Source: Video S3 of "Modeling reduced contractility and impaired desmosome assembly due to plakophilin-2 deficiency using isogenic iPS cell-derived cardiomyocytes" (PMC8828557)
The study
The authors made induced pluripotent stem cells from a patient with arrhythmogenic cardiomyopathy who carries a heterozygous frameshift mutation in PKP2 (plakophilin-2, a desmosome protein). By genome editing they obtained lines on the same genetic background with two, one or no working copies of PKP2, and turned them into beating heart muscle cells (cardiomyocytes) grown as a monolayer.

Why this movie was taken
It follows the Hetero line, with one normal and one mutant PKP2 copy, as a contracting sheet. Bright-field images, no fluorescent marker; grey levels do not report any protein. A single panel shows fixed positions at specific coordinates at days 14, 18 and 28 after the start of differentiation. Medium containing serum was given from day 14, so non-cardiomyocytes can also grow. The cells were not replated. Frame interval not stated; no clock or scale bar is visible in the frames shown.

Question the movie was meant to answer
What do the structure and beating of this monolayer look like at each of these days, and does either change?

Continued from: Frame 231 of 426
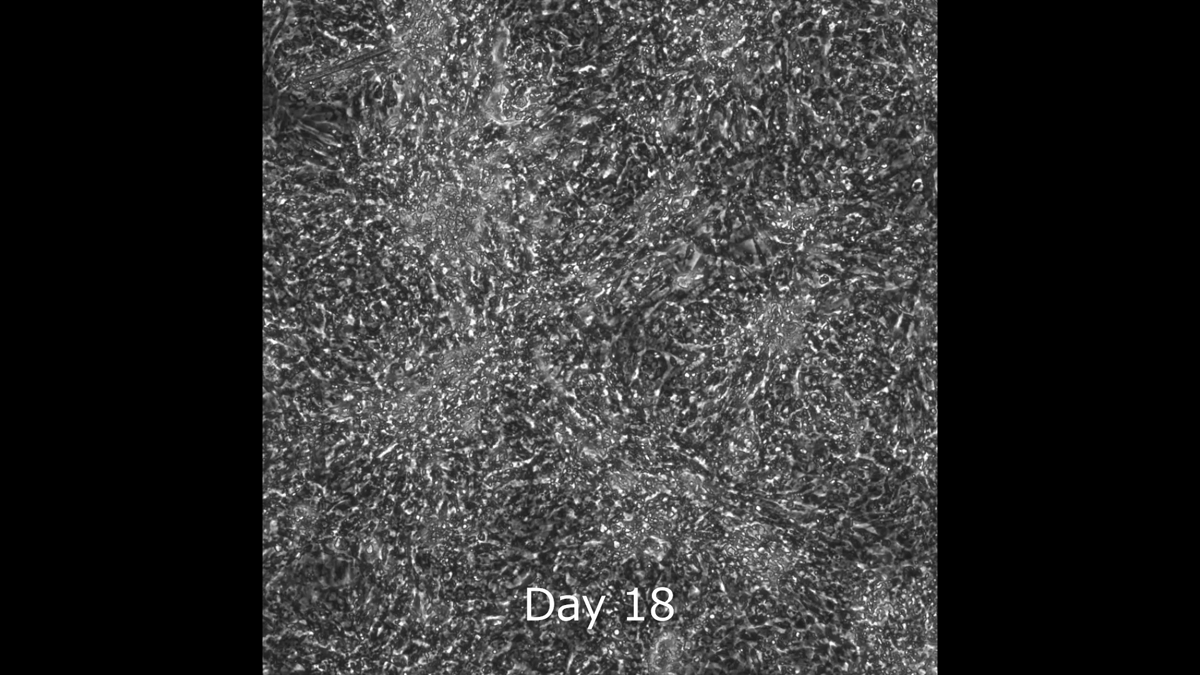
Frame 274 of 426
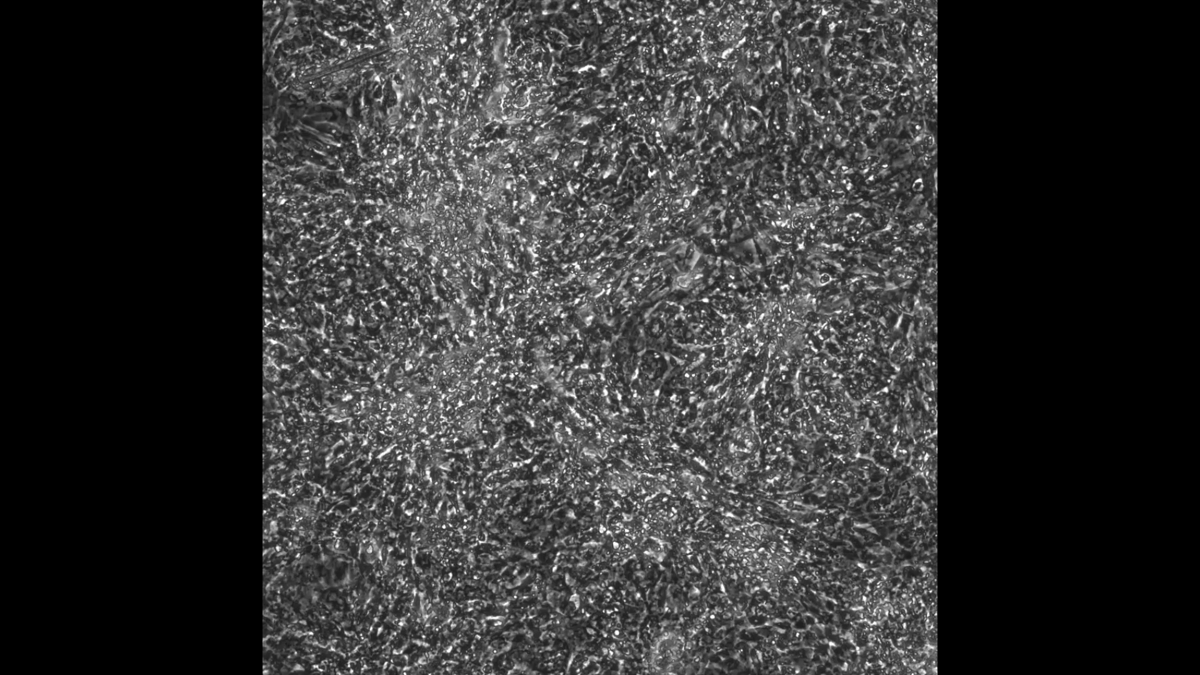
The day 18 sheet relaxes, rests and completes one more beat before this recording ends. Cells shortened at frame 231 let go and are nearly still around frame 248. They contract again around frame 254 and have almost returned to rest by frame 274. The interval is again 29 frames, so the five contractions of this day keep an even rhythm.

The strongest movement is still in the crowded granular regions, which gather neighbouring cells toward them, while tissue between these centres is stretched. Such stretching is expected where strongly contracting regions are joined to weaker ones on a dish that holds the outer edges fixed.

The day label slides away over the same cells, so this is still the day 18 field. After every beat the branched cells, flatter cells and streaks come back to place with no gap. The stretched borders therefore hold with one working PKP2 copy, though other junctions and matrix share the load.

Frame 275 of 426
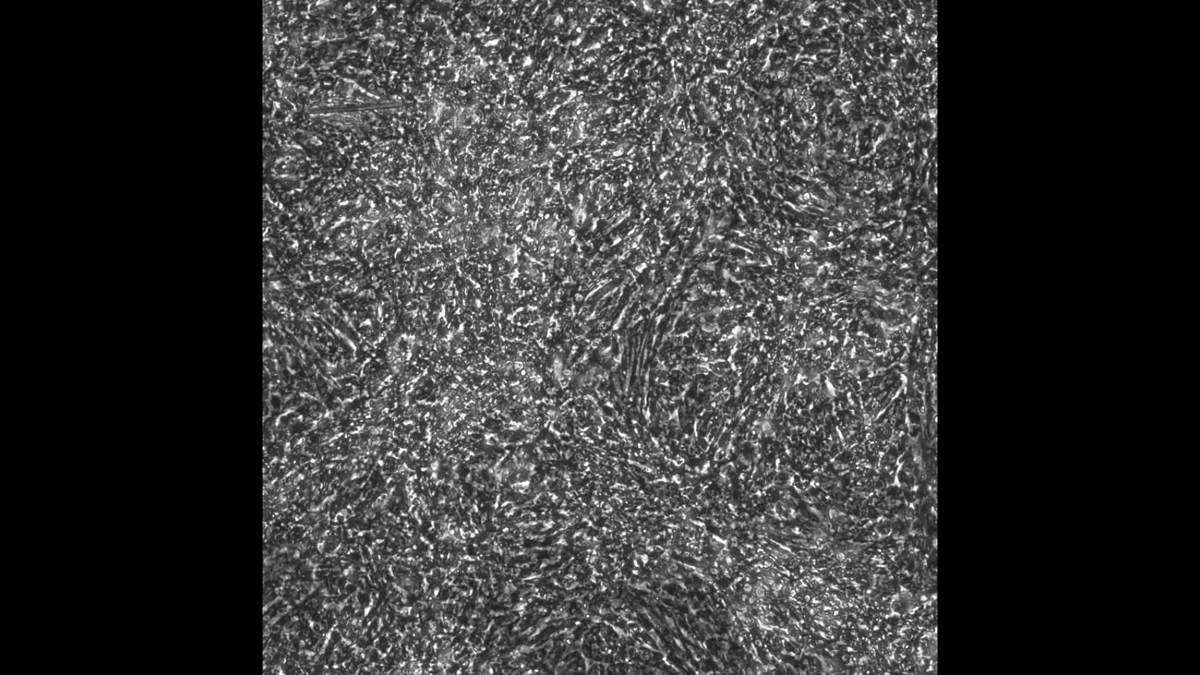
The sheet has probably been remodelled again over several days: almost every cell landmark changes in one step, far too much for a beat, as expected if the movie jumps from day 18 to day 28. No label confirms the day yet. A straight, needle-like feature near the upper left corner seems to persist but lies lower and at a different angle, so the position may match only roughly and single cells cannot be traced.

The cells now look more evenly packed and more often elongated. Parallel bundles run near the centre and curve into neighbouring streaks, while the flatter cells right of centre are no longer recognisable. Sustained tension through junctions and matrix could align cardiomyocytes this way, but serum-fed stromal cells also grow in swirling, parallel arrays, and bright-field cannot separate them.

No tear or bare area appears, so cohesion with one working PKP2 copy still holds here. One frame cannot show beating.

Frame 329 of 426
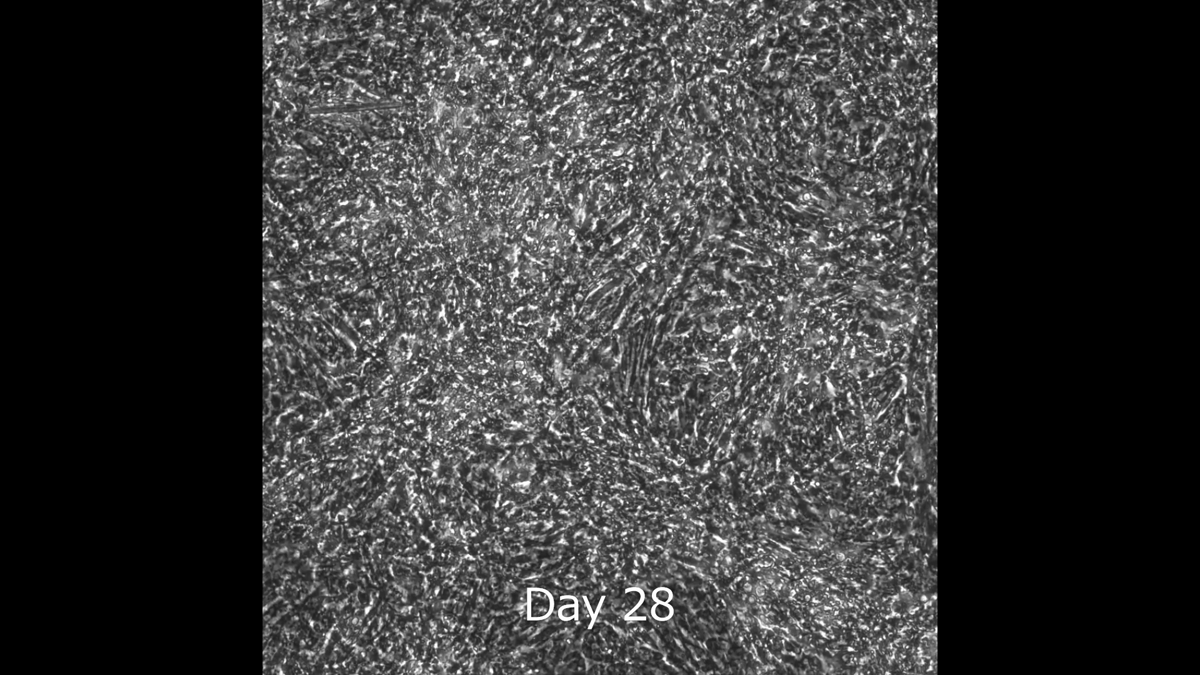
The day 28 sheet beats about twice as often as at day 18; the label confirms the day, so the abrupt change in the last note separates two culture days. The cells contract four times here, with the fastest shortening near frames 277, 292, 307 and 319, and are back near rest at frame 329. If the frame rate is unchanged, the interval has fallen from 29 frames to about 14. The long held contraction has gone: each stroke peaks and begins to recoil at once, leaving little rest before the next.

The excursion of a typical cell is about the same as at day 18, but movement is spread more evenly, with few still areas left. Shortening is again strongest in crowded tissue, while the parallel bundles near the centre move less than most of the sheet. Cells near the pale patch below and to the left of the bundles move about two frames before those beside the streak along the right edge, as if contraction spreads across the field.

Faster pacing would normally shorten the calcium signal and so the contraction; this is an inference. The sheet carries the quicker load without opening a border.

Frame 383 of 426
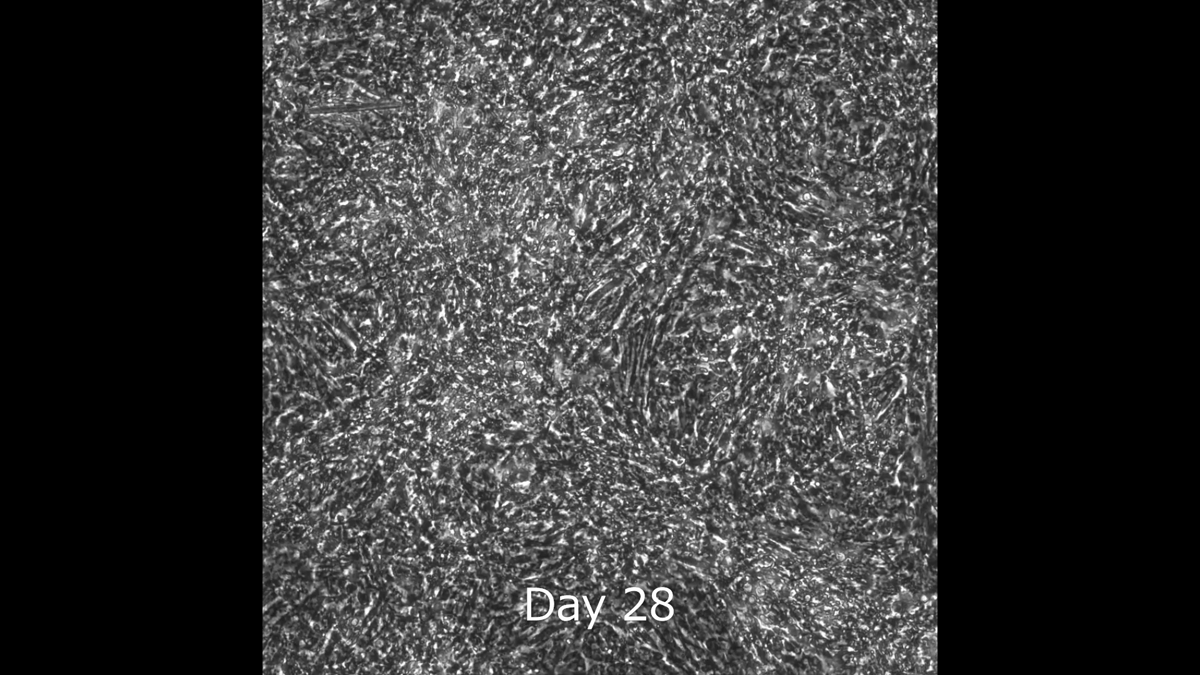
The day 28 sheet beats four more times in this stretch, near frames 333, 346, 360 and 373, and is back near rest at frame 383. The interval stays at 13 or 14 frames, so the rapid rhythm is steady here. Frames 329 and 383 look alike because both fall close to rest.

In each beat the bright elongated cells and rounded bodies between the parallel bundles and the dense streak along the right edge move slightly later than the tissue on the other side of the bundles. The order repeats from beat to beat. It probably reflects spread of excitation across the sheet, although local stiffness and anchoring can also shift when a region moves fastest.

The tissue recoils after each stroke with no creep or opening border. Continuity with one working PKP2 copy therefore persists under repeated quick loading, but serum-fed stromal cells and their matrix could help hold it together, so the credit cannot go to desmosomes alone.

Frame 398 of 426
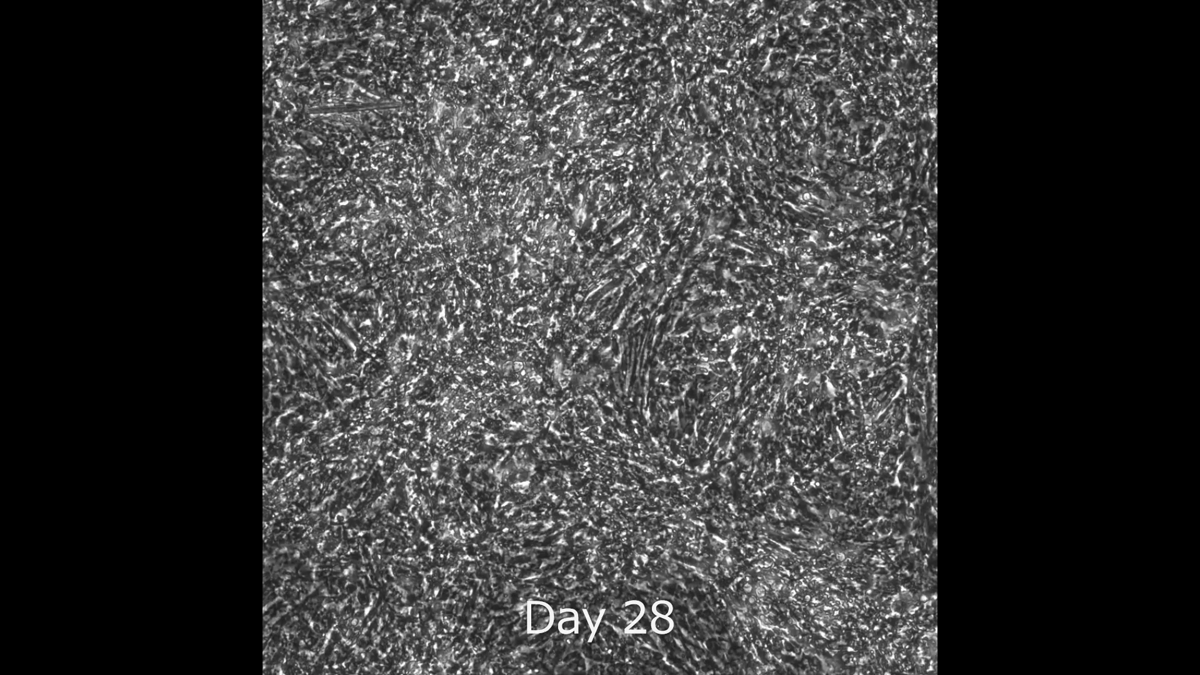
The day 28 sheet completes one whole beat in these fifteen frames. The cells shorten fastest near frame 385, are at full contraction a few frames later and are back near rest by frame 398. The crowded cells around the pale patch and the parallel bundles are carried in and out together, keeping their order, so their unchanged spacing at the two ends shows recoil and not stillness.

Five to six frames of shortening are followed by a longer recoil, with hardly any pause before the next beat is due. Excitation, calcium release and calcium clearance must all fit inside this short cycle. Neighbouring borders stay closed through both the pull and the release, so junctions built with one working PKP2 copy, helped by matrix and other adhesions, tolerate this load.

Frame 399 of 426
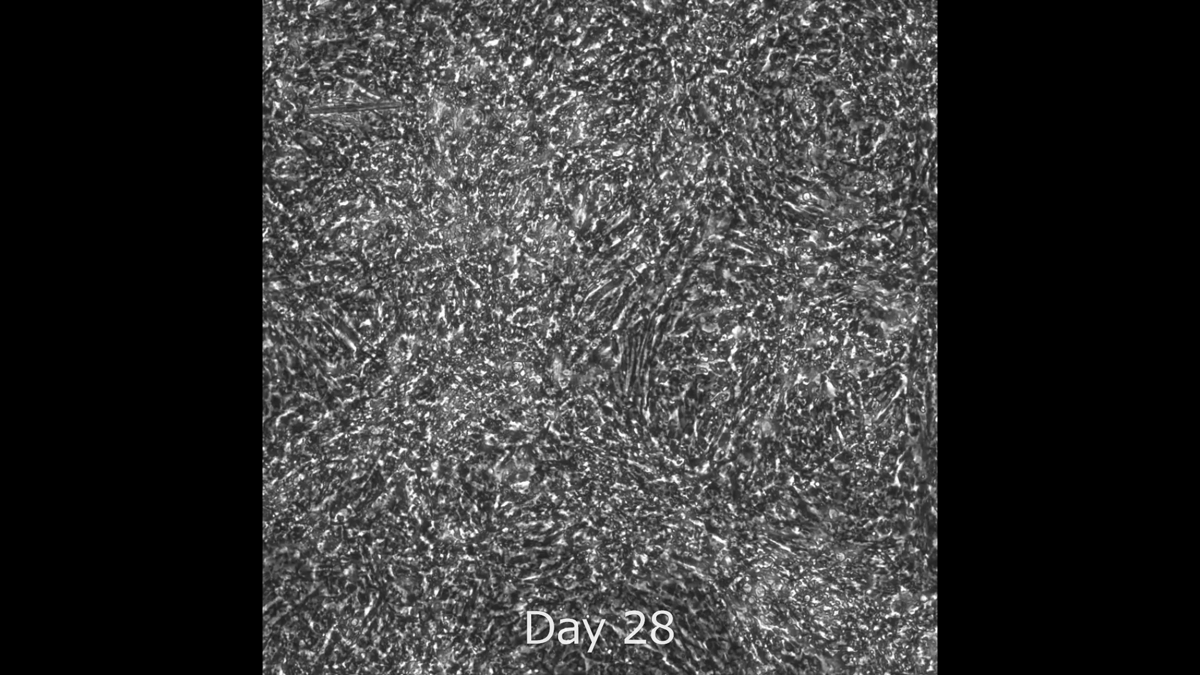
The day 28 sheet starts a new contraction in this single step. Cells between the needle-like feature and the parallel bundles, and others below the bundles, shift together, while those beside the streak along the right edge have hardly moved. A shared direction across so many cells fits the first part of a contraction stroke, with shortening reaching some regions before others.

This is probably an excitation spreading through gap junctions, each region contracting as its calcium rises; late movement beside the right edge could also reflect stiffer or better anchored tissue there. Cells that shorten early stretch those still at rest, so the borders between moving and resting regions carry load now. They stay closed.

The sliding day label does not interrupt the recording, since the same cells lie beneath it.

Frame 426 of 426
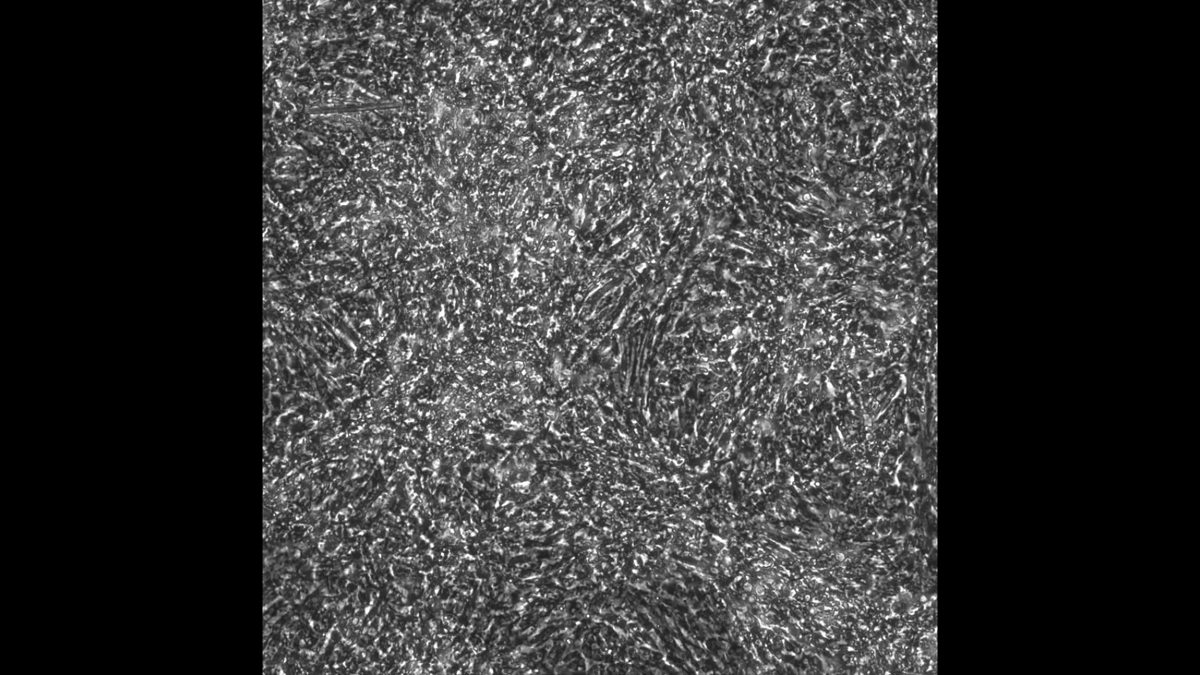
The day 28 sheet finishes the beat that began at frame 399, then pauses before the next. It is fully shortened by about frame 403, relaxes by about frame 411 and stays nearly motionless until about frame 418. It then contracts again and is still shortened at the last frame. The 20 frames between these two strokes exceed every earlier interval of this day, which ran from 12 to 15. The cells were therefore excited late once, by a slowed pacemaker or an impulse that failed to arrive; one event cannot tell which, or count as an arrhythmia. The following stroke has about the usual pattern and is slightly smaller.

Across the three days both structure and beating change. Flat polygonal patches give way to a denser, more aligned sheet, probably through sustained tension, stromal growth or both. Typical excursion roughly doubles after day 14 and stays there, while the interval goes from 16 to 29 to about 14 frames. No border tears under these beats, so one working PKP2 copy is compatible with cohesion, though other junctions and matrix may contribute. A single field cannot show how much of the change depends on PKP2.

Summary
Cardiomyocytes in a sheet normally beat together because gap junctions pass the action potential, calcium triggers sarcomere shortening, and adherens junctions and desmosomes carry the force between cells. Plakophilin-2 helps link desmosomal cadherins to desmoplakin and desmin. These cells have one working PKP2 copy, so they probably make less of it, though the movie does not measure it.

At day 14 (frames 1–122), the cells form a confluent but uneven sheet: crowded granular regions surround flatter polygonal patches, some edged by fibrous bands. The crowded cells contract about every 16 frames with a small excursion, while the flat patches hardly move. By day 18 (frames 123–274), the patches are mostly filled and more cells run in streaks. Beats come every 28–29 frames, a typical cell moves about twice as far, and each contraction is held before a slower recoil. By day 28 (frames 275–426), the sheet is more evenly packed, with parallel bundles and curving streaks. It beats every 12–15 frames with about the day 18 excursion, until one late beat at the end. Sustained tension, stromal growth in serum, or both could have caused the remodelling. No tear appears, and the cells recoil to their places after each beat.

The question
Both structure and beating change. For structure, compare frames 1 or 107 (flat polygonal patches) with 177 (patches mostly replaced, streaks) and 329 or 426 (dense, aligned sheet). For beating, compare rest with contraction: frames 7 and 15, 132 and 142, 415 and 422. The mean travel of a typical cell from rest is about 0.22, 0.50 and 0.48 image pixels on the three days, a few per cent of a cell's width at most, so single frames hide it. Intervals compare only if the frame rate is the same on each day.

The corrected line's matching film (Video S4), measured in the same way, moves about 2.6 times as far as this sheet at day 14 and about 1.3 times at day 18, but not farther at day 28. It beats about every 23, 16 and 15 frames. With one field of each line, this is a hint of weaker early contraction with one copy, not proof. In other work, engineered heart tissue heterozygous for PKP2 made less force than its isogenic control, without a significant change in beating frequency (PMC11041734). Bright-field images cannot show desmosomes, measure force or separate cardiomyocytes from stromal cells.

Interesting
1. The needle-like feature near the upper left keeps about the same length but turns from about 60 degrees from level (frame 1) to 18 (frame 123) and 3 (frame 275). If it is a fibre held in the sheet, the tissue may have rotated locally as it remodelled. Confidence: high that it turns, low on the cause, since dish repositioning could contribute. Test: daily imaging with marks on the dish and beads in the sheet.

2. At day 14 the crowded cells do nearly all the moving and the flat patches move only about a tenth as far; by day 28 few still areas remain. The patches may have been filled by contracting cells, drawn closed by tension, or become dragged by their neighbours. Confidence: high on the motion, low on how. Test: continuous imaging with cardiomyocyte and stromal reporters, with and without myosin inhibition.

3. At day 28 cells near the pale patch move about two frames before those beside the right-edge streak, and this order repeats. After a steady run, the last beat comes 20 frames after the one before it, with a clear rest between (frames 411–418). Slow conduction and a pacemaker pause could explain these, but so could local anchoring and chance. Confidence: high on the late beat, moderate on the order, low on the causes. Test: calcium or voltage mapping over minutes in many fields of both lines, then staining for troponin, vimentin and desmoplakin.

